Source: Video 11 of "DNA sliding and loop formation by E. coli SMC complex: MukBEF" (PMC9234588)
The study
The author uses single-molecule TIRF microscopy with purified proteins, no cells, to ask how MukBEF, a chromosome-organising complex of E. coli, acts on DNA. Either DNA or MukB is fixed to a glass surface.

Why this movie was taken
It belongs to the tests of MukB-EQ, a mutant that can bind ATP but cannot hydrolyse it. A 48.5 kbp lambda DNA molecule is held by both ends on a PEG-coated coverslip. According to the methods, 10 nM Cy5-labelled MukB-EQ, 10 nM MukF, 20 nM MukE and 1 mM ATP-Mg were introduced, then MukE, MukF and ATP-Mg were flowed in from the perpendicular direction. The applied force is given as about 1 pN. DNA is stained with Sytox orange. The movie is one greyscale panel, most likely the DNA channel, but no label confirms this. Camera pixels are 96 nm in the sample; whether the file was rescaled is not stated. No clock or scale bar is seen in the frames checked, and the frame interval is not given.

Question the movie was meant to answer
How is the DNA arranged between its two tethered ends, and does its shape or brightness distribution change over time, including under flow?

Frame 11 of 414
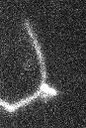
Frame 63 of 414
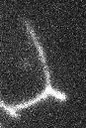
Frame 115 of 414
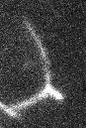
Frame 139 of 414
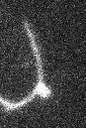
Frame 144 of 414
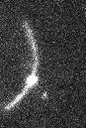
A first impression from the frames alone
The branch could be a plectoneme (supercoiled side branch), an alternative the notes did not consider. Seen: a saturated compact spot on a doubly tethered DNA opens under side flow into one thick, bright branch with no resolved eye, then folds back without being lost (63, 115, 203, 255; back at 144, 260, 272). Established: intercalating dyes such as Sytox orange change twist, and on torsionally constrained DNA this can make plectonemes, which appear as bright spots. Inference: a plectoneme, possibly pinned by MukB-EQ, would give the same closed, reversible branch with no clamped loop. Against it, DNA held by one strand per end can swivel, and free plectonemes tend to diffuse or hop, whereas this site persists.

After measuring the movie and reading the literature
DNA side branch under flow: probable clamped loop
In one DNA molecule, a bright knot opens into a short side branch when liquid flows past and folds back when flow stops, and it behaves more like the protein-held loop the source paper already shows than like a wandering supercoil caused by the dye, although the test that would separate the two was not done.

The deciding tests are absent: no protein channel, no nicked or bare DNA, no proof that the ends swivel. What follows is one molecule, and its mechanism is inferred.

The first reader described the picture correctly. A bright knot on a doubly tethered lambda DNA opens under side flow into one thick branch and folds back, in 2 of 2 flow episodes (frames 8-139 and 200-262). The branch carries 2.3-3.6 times the upper arm's intensity per length and is slightly wider. Two strands of a loop would do this; so would a plectoneme. Shape does not decide.

Behaviour leans towards a fixed loop. In all five no-flow windows the knot keeps 23-25% of the DNA signal and the upper arm 62-65% of the arm signal. Published Sytox-orange plectonemes fluctuate along DNA, vanish on nicking, and were made with multiple-biotin ends; single-biotin ends rotate. The paper reports bulbs on only 1/98, 1/60 and 0/58 DNAs under dye-containing conditions where MukB does not compact DNA, so dye alone rarely makes them.

Several results pull the other way. The knot drifts 4.7 px over frames 276-414, so it is not perfectly still. The branch lengthens within both episodes (Spearman 0.59 and 0.66). It does so as the junction moves downstream and the arm thins, and branch intensity has no significant trend (p=0.90 and 0.24), but the second episode has ten windows and a positive slope. The one S1 molecule without a fixed bulb is slack, and its highest peaks overlap those here. In S11 the bulb gains a faint tail under flow, but stays large, the tail leaves the frame beside another object, and the author warns of dye leaking into the Cy5 channel. The frequent bulbs with MukB alone do not open into loops.

The background also mislabels the file. Fig. 3B shows this very molecule as wild-type MukBEF with ATP, and 3 of 3 identified neighbours fit the supplement order that makes mmc11 video S9. Arguments resting on MukB-EQ do not apply here.

Verdict: protein-closed loop about 80%; free or pinned plectoneme about 12%; a clump or other cause the rest. The paper arrows the branch as 'loop' and says it does not grow. It does not discuss dye plectonemes, though Fig. 5C sketches a supercoiled clamped loop. Nothing in the observation is new, and the new interpretation has no positive support. Nicked lambda, dye titration and two-colour imaging would settle it.

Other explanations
1. Free dye-induced plectoneme (about 3%). For: closed bright branch, no eye. Against: published Sytox-orange plectonemes fluctuate along DNA and vanish on photo-nicking; this one has stable DNA content. Multiple-biotin ends were used there; single-biotin ends swivel.
2. Plectoneme pinned by MukBEF or by sequence (about 9%). For: sequence and proteins can fix position (PMC8669397 abstract); slow drift fits weak pinning. Against: needs torsional constraint; no sudden loss in 414 frames, but nicking was not shown and the frame interval is unknown, so this is weak.
3. Clump of bridged DNA drawn out by flow, no single base (about 6%). For: length rises with flow, and S11's bulb stays compact. Against: nearly level axial profile in frames 61-135.
4. Second DNA or surface sticking (about 2%). Against: the branch folds back into a bulb that moves with the tethered DNA.
Protein-closed loop: 80%, which includes a loop that is also twisted inside (about 5%; not testable here).

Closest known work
Nearest: PMC9234588 (source, opened): same molecule, called a loop. Left as new: nothing in the observation; only a critical check against dye plectonemes.
PMC10132971 (passages opened, Smc5/6): lambda DNA, Sytox orange, perpendicular flow; flow on a mature punctum 'verified it as a single loop'. Differs: loops grow by extrusion.
PMC6301789 (passages opened): Sytox-orange plectonemes on 20 kb DNA with multiple-biotin ends; dynamic, sequence-biased, lost on nicking, no protein.
PMC13365190 (passages opened): single-biotin ends allow rotation; six biotins per end used to get plectonemes.
PMC9890231 (passages opened): condensin constrains supercoils; cites MukB supercoil work.
PMC8669397 (abstract only): MukBEF bound to two helices, arms of a plectonemic loop.
PMC5641887 (not available): title only, MukB sequesters supercoils and stabilises isolated loops.

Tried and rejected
Net growth of the branch: length rises in both episodes but follows the junction downstream; intensity trend not significant (fixed-origin version in a check overstated it). Hopping: none, but 4.7 px drift; position mean-square change rises from 7.7 to 23.6 px2 between lags 1 and 100. S1 as a plectoneme control: rejected, since wandering there can be ordinary slack-chain fluctuation; it only shows no fixed bulb in one molecule. Photo-nicking loss: none seen, uninformative. mmc8 and mmc12: too crowded. Largest-object threshold merged bulb and arms. Checks crashed.

